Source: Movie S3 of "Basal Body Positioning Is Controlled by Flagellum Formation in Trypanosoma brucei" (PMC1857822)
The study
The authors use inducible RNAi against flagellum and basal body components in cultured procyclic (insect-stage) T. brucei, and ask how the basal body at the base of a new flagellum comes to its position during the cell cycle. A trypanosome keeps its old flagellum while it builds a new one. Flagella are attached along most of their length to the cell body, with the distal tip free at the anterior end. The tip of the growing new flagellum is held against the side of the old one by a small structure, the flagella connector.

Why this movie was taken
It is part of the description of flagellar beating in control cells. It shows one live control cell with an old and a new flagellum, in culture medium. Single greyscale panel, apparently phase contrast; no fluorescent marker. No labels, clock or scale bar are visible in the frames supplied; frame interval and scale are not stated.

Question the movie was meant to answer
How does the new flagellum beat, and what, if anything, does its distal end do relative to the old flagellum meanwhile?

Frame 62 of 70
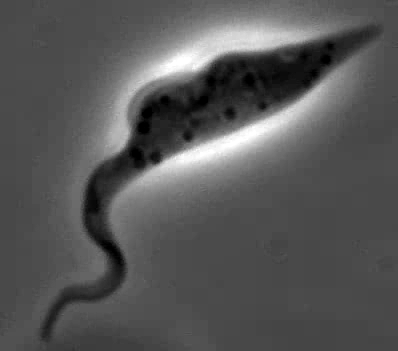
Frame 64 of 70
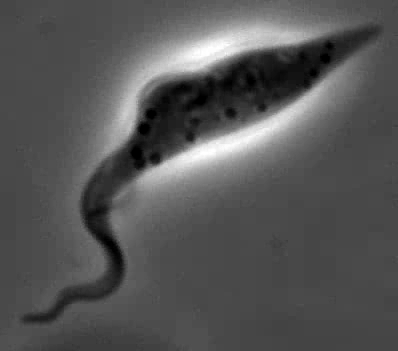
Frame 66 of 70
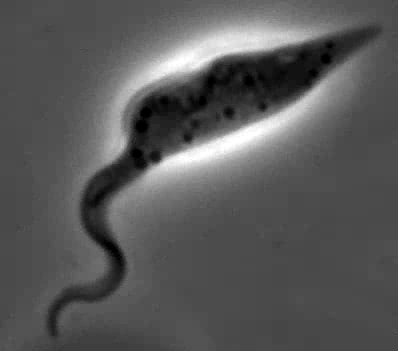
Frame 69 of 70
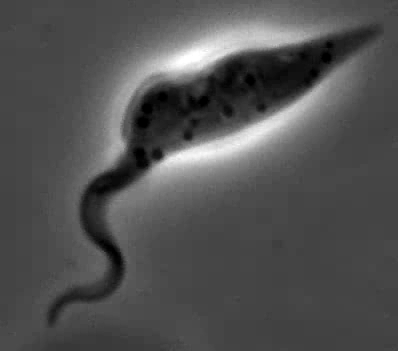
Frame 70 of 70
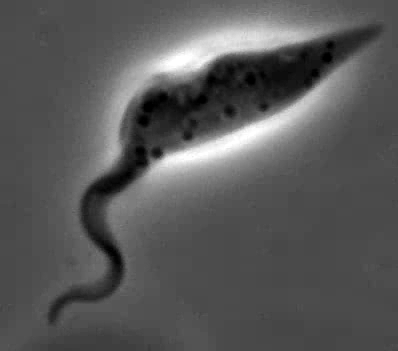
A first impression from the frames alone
The distal end of the new flagellum retreats a long way along the old flagellum toward the body, without detaching. Seen: the strand's dark end, near one site at frame 64, lies progressively closer to the body at 66, 68 and 69 and stays back at 70. My notes put the total at about 12% of the granular body's length. The old flagellum beyond it becomes uniformly pale, and no free tip swings out. Known: the flagella connector holds the new tip against the old flagellum and moves with it as it grows. Inference: the connector may slip or be driven backward, opposite to growth, within a few frames. That makes it a mobile mechanical clutch instead of a fixed anchor. The connector is unresolved and the strand's identity is inferred.

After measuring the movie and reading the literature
New flagellum's tip slides back toward the body
In one trypanosome the tip of the growing flagellum appears to shift back along the older flagellum it is joined to, twice in one short film, a movement the authors themselves describe for this film.

What cannot be tested comes first. There is no marker on tip or connector, wave direction could not be measured, and the one other control movie shows no clear tip. What follows concerns one cell.

A procyclic trypanosome builds its new flagellum with the tip held to the side of the old one by the flagella connector. The first reader saw the dark end of the new strand move toward the body in the last frames. I tracked that end in all 70 frames. It is real: from frame 64 to 70 it goes 30 px toward the body, 11.6 SD outside the scatter of frames 26-64, while the posterior body is still and the distal bend of the old flagellum moves 4 px the other way. All 18 tracker settings agree. No free tip is seen.

The same thing had happened before. Between frames 13 and 19 the end withdrew 12 px, and by 26 it was back. So there are two proximal shifts, and one return; the second shift runs into the end of the file.

The main rival is projection: a strand lying differently could seem to end elsewhere. I compared each shifted frame with baseline frames of similar lateral strand position. In 13 of 14 the end lay outside all eight matches; frame 65 did not, and frames 20 and 65 were poorly matched. This speaks against lateral pose as the cause, but rotation out of the plane stays untested. A bulge at the shoulder, expected if slack were taken up, did not follow the tip consistently.

The interpretation is therefore partly supported. Seen: the end of the strand shifts both ways on a nearly still old flagellum. Inferred: that it is the tip, and that the connector goes with it. Untested: slip, motor or stretch, a drive by beating, and a 'clutch'.

The source paper reports the shift. Its text says the tip seems to be shifted along the old flagellum when waves alternate, proximally at transitions to tip-to-base waves, and the legend of this movie puts the proximal shift in its second part. The authors use it to explain the scatter in Fig. 4B. No figure opened plots it. A later paper calls the connector mobile and the late tip immobile, which sits awkwardly with this movie.

Verdict: a correct observation, already reported. A time course and one earlier retreat with return are added. If the scale of S2 applies, the larger shift is about 1.6 um. A tagged connector filmed at high speed in beating and paralysed cells would settle the mechanism.

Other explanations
1) Apparent shift from overlap, rotation or defocus with the connector fixed, about 15%. For: phase contrast in projection; in 66-70 the neck bends and the strand lies lengthwise. Against: 12 well-matched frames lie outside pose-matched baseline, and body and distal bend are nearly still. Not excluded out of the plane.
2) Tip attached but connector or flagella stretch without junction sliding: a sub-reading inside the 80%, about 15-20% overall. For: full return in 19-26. Against: about 1.6 um, if the scale holds, seems long for a small junction (inference).
3) Tip detachment, about 5%. Against: no free tip, and return after the first episode; the second ends with the file.
4) Drift, splice or tracker artefact, under 1%: still body, no duplicate frames, 18 of 18 tracker settings agree.

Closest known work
PMC1857822 (opened) is the nearest: same cell, movement and direction. Left as new: only a tip track over time and the first full retreat and return, in 1 cell. PMC4731218 (opened in passages): the connector is mobile, by an unknown mechanism independent of growth, and the tip is said to be immobile after about 50% of the old flagellum; reversible shifts during beating did not appear in the passages read. PMC6771564 (opened in passages): connector proteins, migration to about halfway, and a remark that FCP4/TbKin15 may be stretched by two beating flagella; no live tip tracking in those passages. PMC7712620 (abstract opening only): two joined flagella in Vickermania, not this movement. Briggs 2004 and Davidge 2006, cited there, were not read.

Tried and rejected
Wave direction from the upper body contour: lagged correlation was ambiguous, with shifts up to the search limit, so the link between wave direction and tip shift is untested. Shoulder bulge as a length-conservation test: Spearman with tip position -0.48 in frames 1-65 but -0.24 over all frames, and the shoulder goes opposite ways in the two episodes, so this came out against. Same neck kymograph on S2: no unambiguous tip. Pose matching failed to match frames 20 and 65.

